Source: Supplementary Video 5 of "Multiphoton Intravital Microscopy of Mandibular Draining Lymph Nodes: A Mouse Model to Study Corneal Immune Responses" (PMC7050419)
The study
The authors set up multiphoton imaging of the mandibular lymph nodes, which drain the cornea, in live anaesthetised mice, and use it to study immune cells at steady state and after corneal transplantation.

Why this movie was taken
It is a zoomed time-lapse 3D view of the parafollicular area (T cell zone) of one node in a CD11c-YFP mouse, labelled steady state (no transplant) on its opening title card and in the caption; one passage of the text cites it in the transplant section. Green is YFP driven by the CD11c promoter, used to mark mainly conventional dendritic cells. Elsewhere in the paper blue is second harmonic signal from collagen; the blue and cyan objects here are not explained. Single panel in a box. The methods give stacks every 30 s over 30 min (3 µm z-steps); a Time colour bar is printed, its meaning not stated. Scale bar 50 µm.

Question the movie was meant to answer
What shapes do the CD11c-YFP cells have, and how, if at all, do the cells and their extensions move and contact each other?

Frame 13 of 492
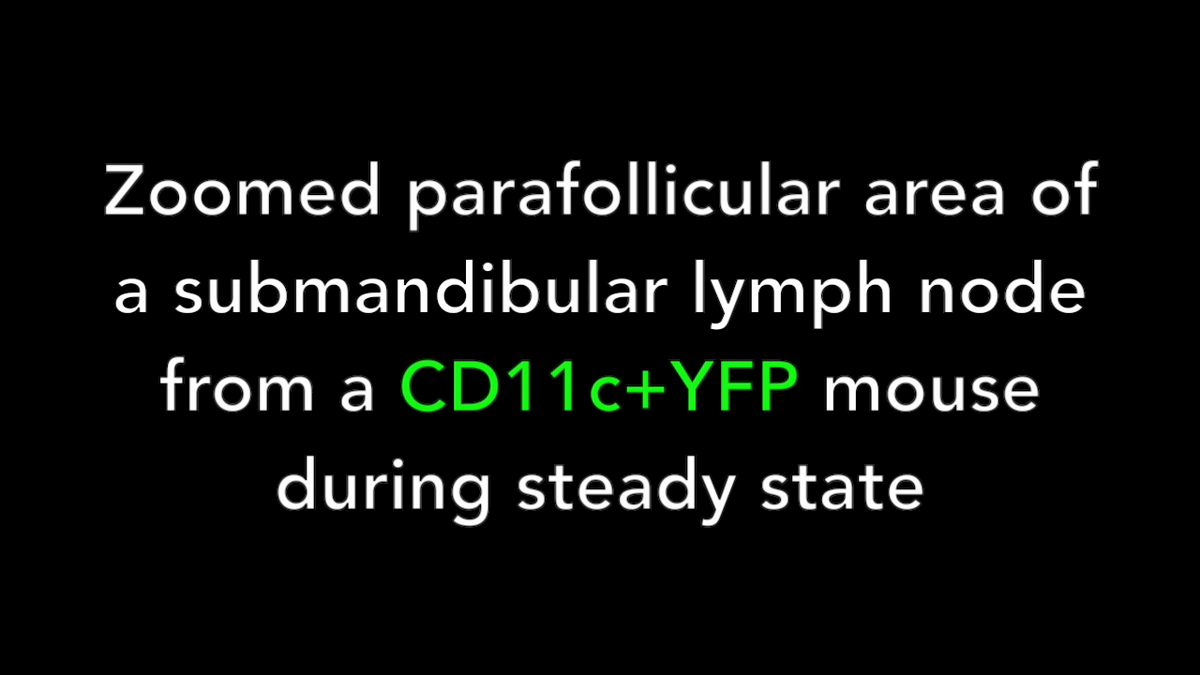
The system is the T cell zone of a lymph node that drains the cornea, where dendritic cells display antigen to passing T cells. Dendritic cells reach this zone either through the lymph, carrying material from tissues such as the eye surface, or from the blood as precursors that mature in the node. In other lymph nodes, resident dendritic cells spread along the fibres of a stromal reticular network and stay largely in place while extending and retracting dendrites, so that fast-crawling T cells brush against many of them; newly arrived migratory cells move more. Peptide–MHC on the dendrites is what those T cells scan, and without a matching antigen or inflammatory cue contacts are usually brief and favour tolerance.

Here the CD11c promoter drives YFP, which should fill the cell body and processes of mainly conventional dendritic cells, though some macrophages and other CD11c-expressing cells may also be labelled. T cells carry no stated label, so the movie can test dendritic cell shape, dendrite movement and contacts among YFP cells, but not T cell scanning directly.

The node is declared to be at steady state, with no transplant driving inflammation. Only the title card is visible so far, so the cells' actual shape and behaviour remain to be seen.

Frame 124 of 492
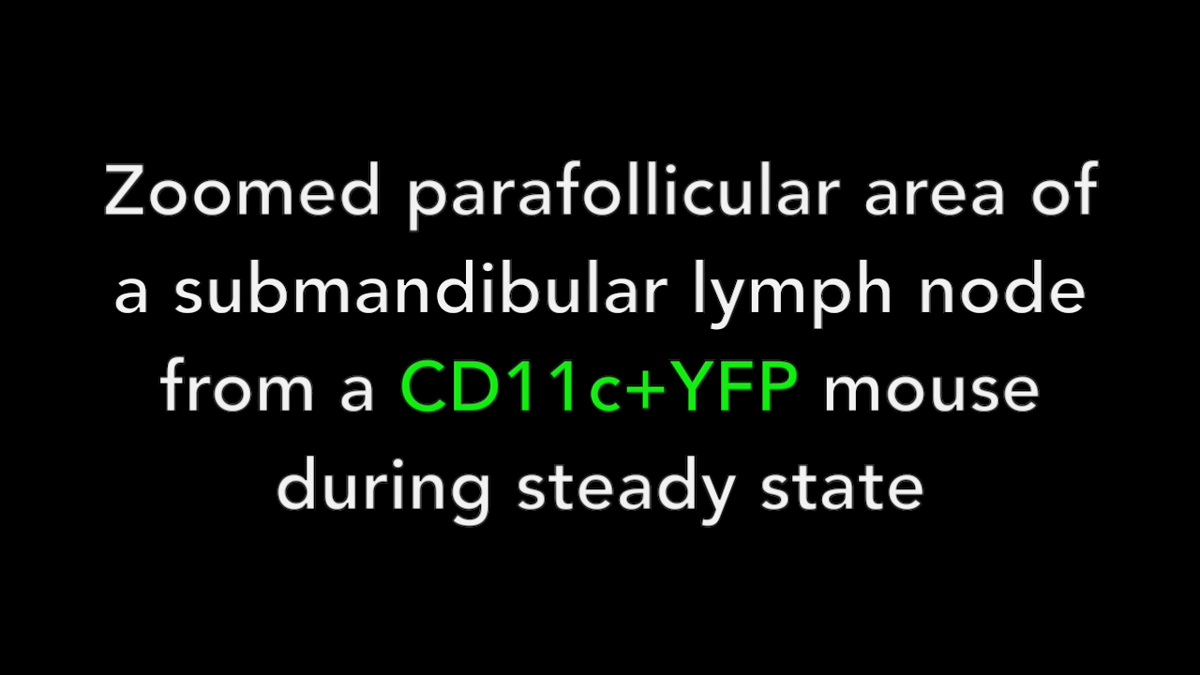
No dendritic cell has come into view yet: the title card is still showing and only beginning to fade, so this interval says nothing about how the T cell zone behaves, and the elapsed frames should not be counted as a period in which the cells stayed still.

When the tissue appears, the useful test is whether YFP-filled cell bodies hold their positions while their dendrites lengthen, shorten or swing, as expected of resident dendritic cells, or whether whole cells change neighbours, as newly arrived migratory cells would. With stacks planned every 30 s, slow dendrite remodelling should be resolved, but very brief touches could fall between time points, and processes that overlap in the 3D view need not be in true membrane contact.

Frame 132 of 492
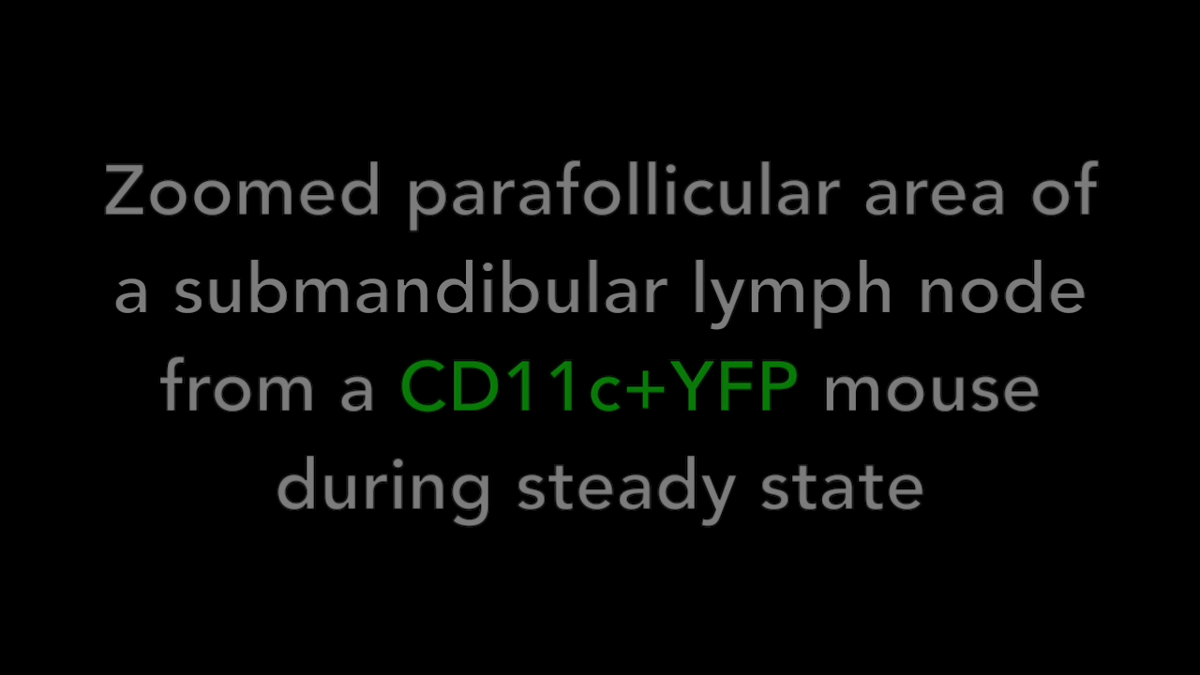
The dendritic cells of the T cell zone are still out of view: only the title card is fading, so nothing can yet be said about their shape, dendrite movement or contacts. The dimming belongs to the title and is not a loss of YFP or a change in CD11c promoter activity.

The card's "steady state" label does set the expectation for what follows. Without a graft, dendritic cells in this node would probably be a mix of residents and a smaller, continuous trickle of migratory cells carrying self and harmless antigen from the drained tissues, as known from other skin- and mucosa-draining nodes. YFP alone will not separate these two populations, so any difference in how far cells travel would only hint at their origin.

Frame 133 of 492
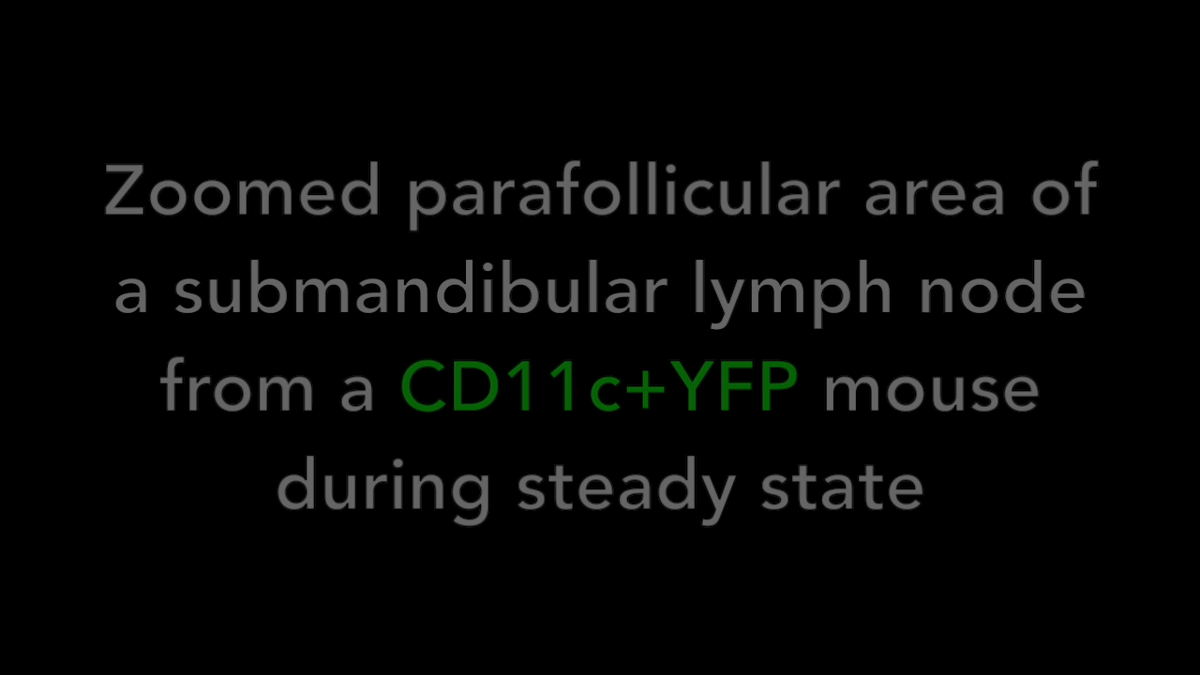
The dendritic cells remain unseen: the title card has only faded one step further, so this interval adds no evidence about their shape, dendrite movement or contacts, and neither movement nor stillness can be inferred from it.

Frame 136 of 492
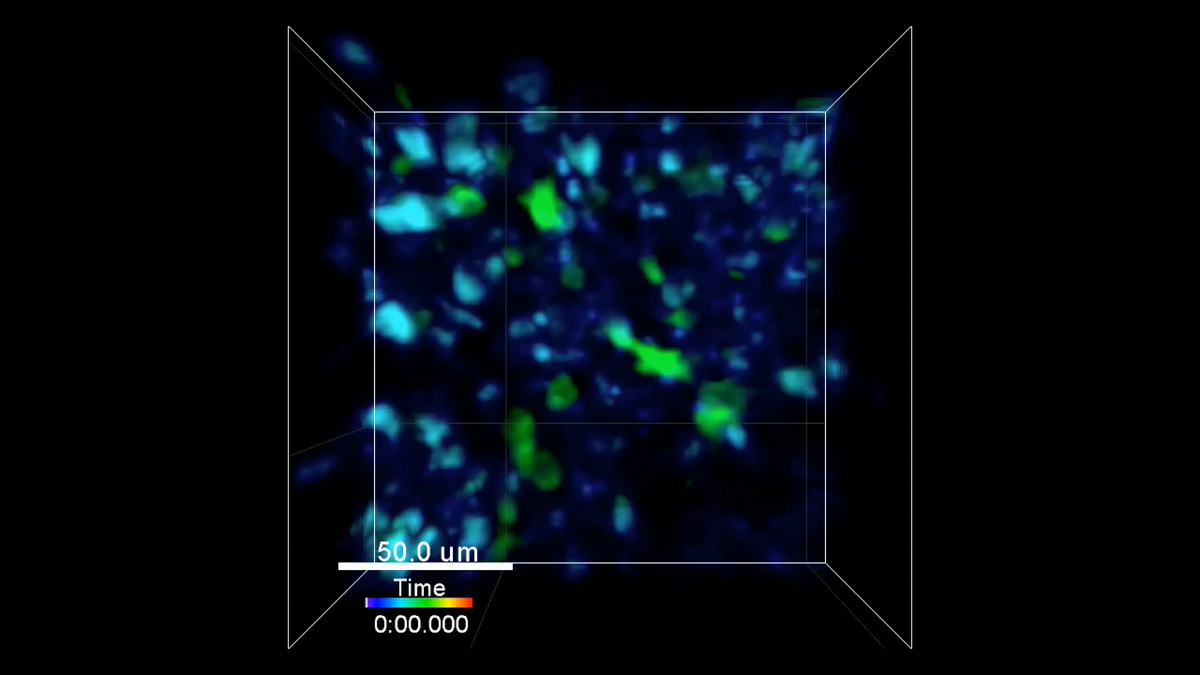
The T cell zone now appears at its first time point, and its YFP cells are scattered individuals of mixed shape, not one continuous web. The brightest, near the centre, is elongated and angular, with a blunt extension joined to one end; overall it spans roughly 30 µm, allowing for perspective. Another bright cell is compact with short corners, while several dimmer ones are rounded or oval. The angular cells fit dendritic cells spread among packed lymphocytes, whereas the rounded profiles could be less spread cells, other CD11c-expressing cells, or bodies whose fine dendrites are too thin or dim to resolve.

Many neighbours carry the unexplained second signal with little YFP. They may be autofluorescent macrophages or stromal material, but their identity is open. The extension of the central cell shows both signals, so it could be its own process or a separate cell pressed against it. The clock reads zero, so this is a starting arrangement: movement and lasting contacts cannot yet be judged.

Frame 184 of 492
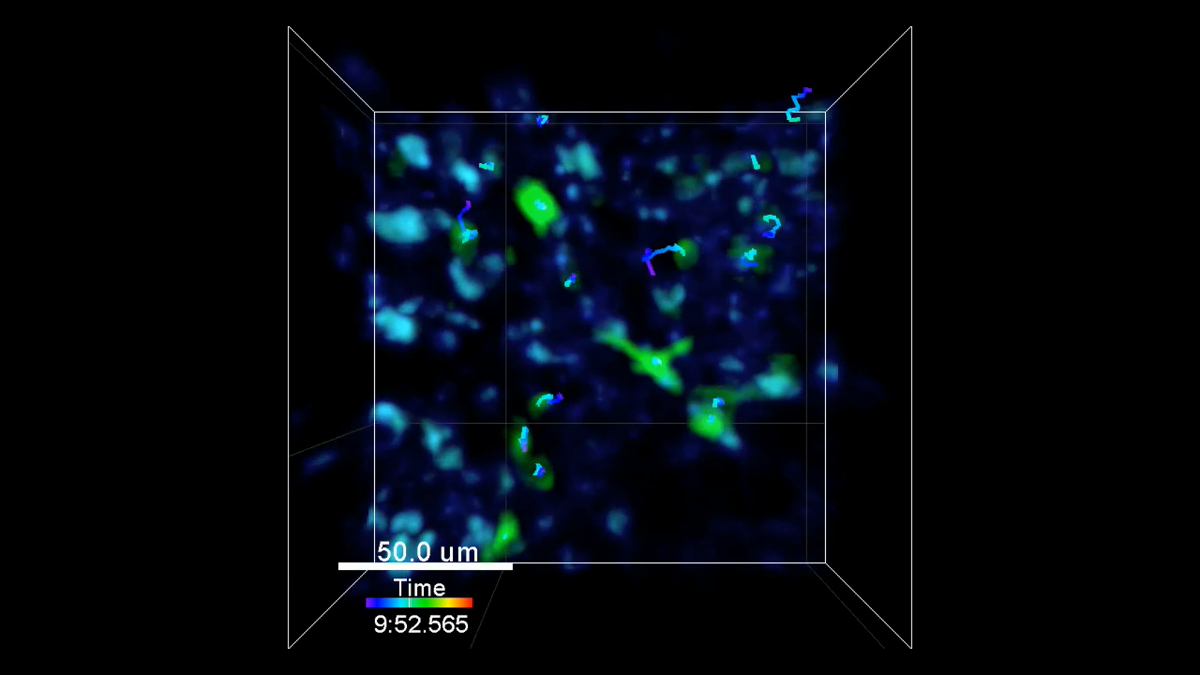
The brightest dendritic cells are remodelling their processes while their bodies stay put, whereas some smaller YFP cells crawl. The central cell first works a short nub on its upper flank, present from about 0:37 and sharpest near 5 min. It then absorbs the nub by about 7:30, while the end opposite its older extension grows a new arm, roughly 10 µm long by 9:52. The older extension stays continuous with the YFP-filled body, favouring a true process with a dual-signal object against its end. The bright cell above holds out a short side protrusion between about 3:40 and 6:10, then withdraws it and rounds up. Below, another cell extends a YFP bridge that reaches a dual-signal neighbour by about 3 min and is still there at 9:52, though overlap in depth could mimic contact.

A small rounded cell travels about 15 µm with a sharp turn, and another moves about 10 µm away from a stationary neighbour. Fixed neighbours argue against tissue drift. Near the volume's edge, a compact second-signal object sprouts a process from about 5–7 min, reaching roughly 8 µm by 9:52. The drawn lines are tracks coloured by time, not dendrites. Actin-driven protrusion probably underlies the remodelling, widening the area sampled, but T cells remain unseen.

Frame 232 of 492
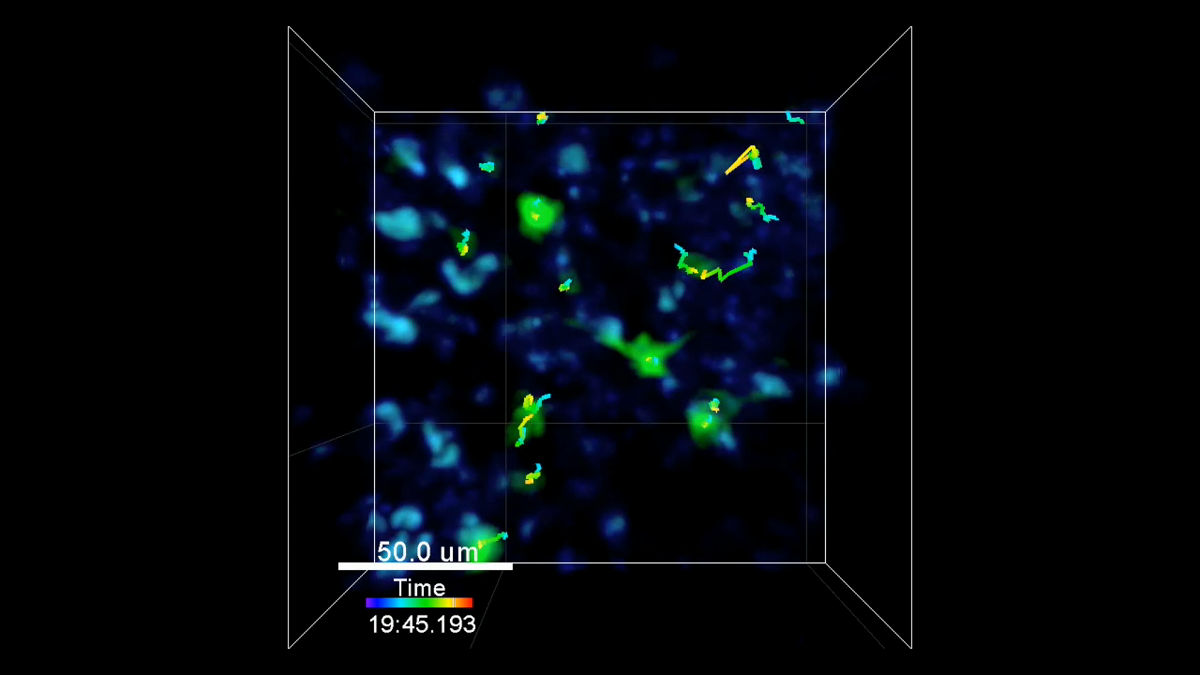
The central dendritic cell rebuilds its processes around a held body, while smaller, dimmer YFP cells come together. Its newer arm lengthens and thins until about 14–16 min, then shortens. From about 15 min its older extension can be followed past the dual-signal object to roughly 28 µm from the body, so that object lies beside or over the process. Its lower corner is drawn in near 15 min and replaced by a narrower point by about 17 min. By 18:31 a new upper nub makes the cell star-shaped. Such turnover fits a resident sampling its surroundings, probably by local actin assembly and contraction.

One dim cell to its upper right is still about 9 µm from its neighbour at 12:57, then stretches across the gap, so the profiles touch by 13:34. By about 17 min they form one compact oval that lasts through 19:45. Another pair below the bright rounded cell converges by about 18:30. Earlier, one of them spreads a broad lobe near 14:48, which by 17:17–17:54 is a dim patch apart from it, possibly a separate cell. Overlap in depth remains possible for both pairs, and no transfer or signalling is shown.

The YFP bridge fades at 17:54, recovers by 18:31 and fades again at 19:45, so it flickers and no lasting break is shown. Near the lower edge, a bright cell shifts roughly 7 µm against a dual-signal neighbour, so brightness does not strictly predict staying put.

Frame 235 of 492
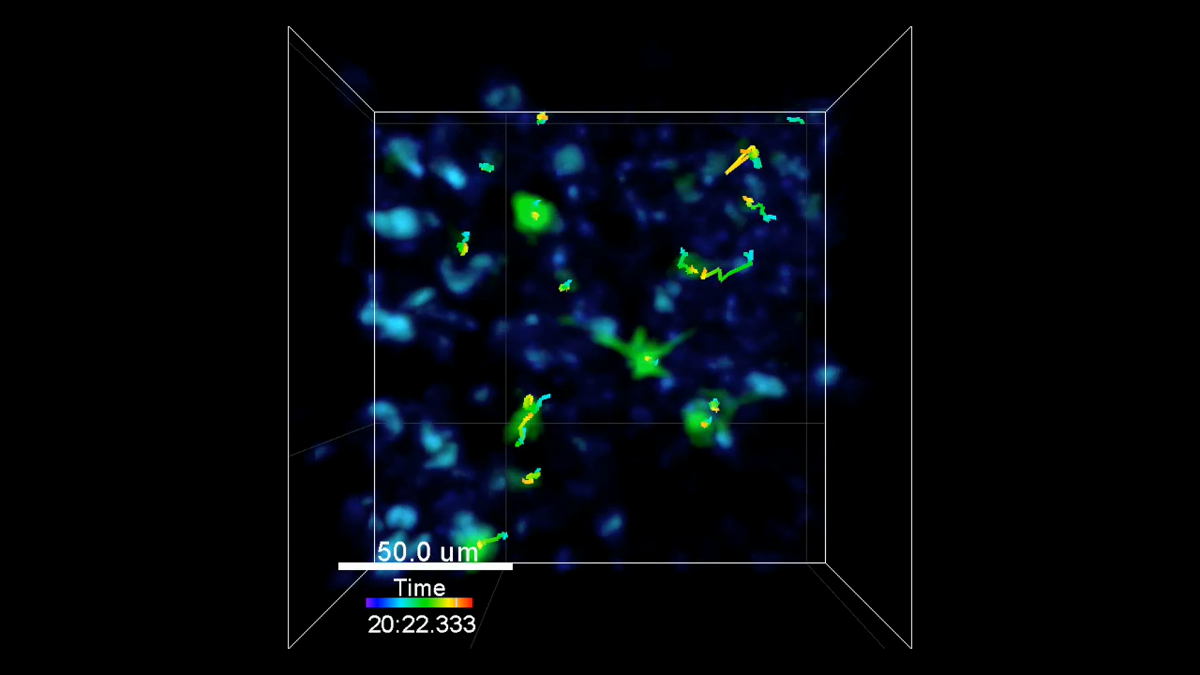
The central dendritic cell, already star-shaped, re-extends its upper nub within about 37 s. The nub had shortened slightly by 19:45 and now lengthens again by roughly 2 µm, while the lower point keeps its length beside a small object carrying the second signal. The longer arm and older extension remain, so one short protrusion pulses while established ones are kept. Local actin polymerisation probably drives this, letting an anchored cell probe repeatedly from the same site. Whether the lower point touches the object cannot be settled, because they could lie at different depths.

Most YFP cells and their unlabelled-for-YFP neighbours shift together by less than 1 µm, which is tissue drift and not crawling. Just below and to the left, the converged pair and the dim patch beside it merge into a more compact oval as the upper member dims, so that apparent contact may be changing or slipping out of the bright plane. The YFP bridge is brighter again than at 19:45, so its last fading was a flicker and not the start of a break.

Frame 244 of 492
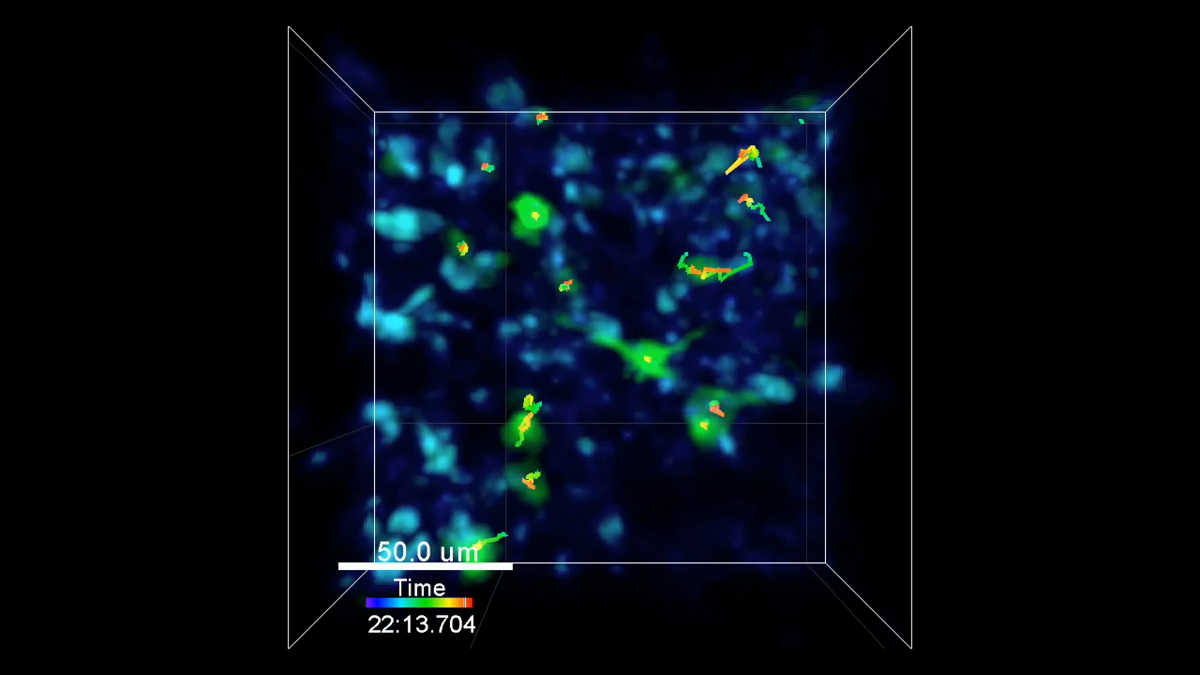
The central dendritic cell withdraws its upper nub while keeping its lower protrusion and main branches. The nub is largely gone within 37 s and does not return by 22:13, whereas the lower protrusion stays 10–12 µm from the body centre. By 21:36 the longer arm is a faint shaft with a small swelling at its tip. Loss at one site beside persistence at another suggests actin turnover controlled locally, though part of the arm may lie out of focus.

The whole volume, both signals and background together, becomes about 1.6 times brighter at 20:59 and again at 22:13, with 21:36 back at the earlier level. Spreading seen only in the bright time points is therefore unsafe to read as growth, and a brighter bridge or wider dim cell need not mean more YFP.

The rounded bright cell above pushes a short lobe from its lower side, clear at the unbrightened 21:36 and still present at 22:13, so rounding up was a pause and not a loss of protrusive activity. Beneath the converged pair, a dim cell has spread toward the lower right by 21:36. To the upper right, the adjoining pair stays a compact oval while its track steps about 5 µm, which favours mixed track identities over rapid movement.

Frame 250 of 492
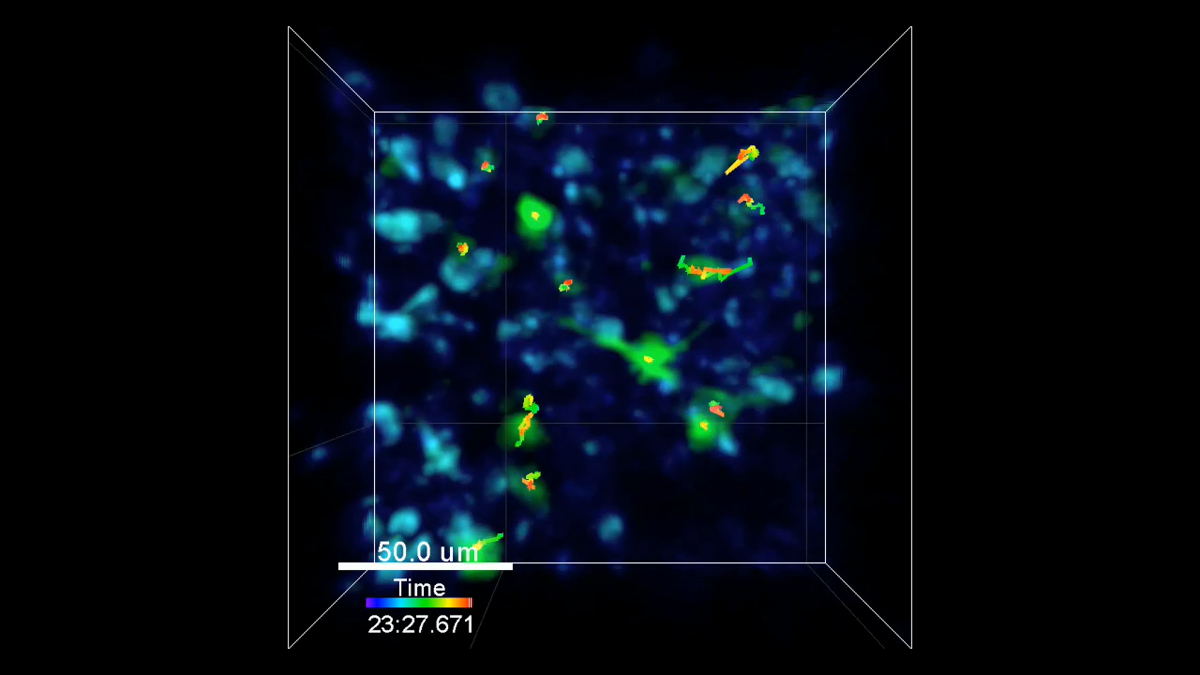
The central dendritic cell goes on losing its right arm while its body thickens. Between 22:13 and 23:27 overall brightness is nearly constant, so these changes can be compared fairly: by 22:50 the arm thins near the shaft, leaving only a faint thread, while the body and its lower side broaden around a nearly fixed position. The opposite extension is unchanged, running past the dual-signal object to roughly 30 µm from the body centre. The cell therefore appears to draw in one branch while keeping another. Cytoplasm from the shrinking arm may flow back into the body, though that is a guess, and a small focus change could also hide a thin arm.

The bright cell above has mostly withdrawn its lower lobe by 22:50, so that lobe was transient, and a dim new bulge appears beneath it by 23:27. The upper cell of the converged pair keeps a broad, triangular outline. The YFP bridge dims slightly but stays traceable, with no clear break. No tracked cell travels far here: remodelling dominates over migration.

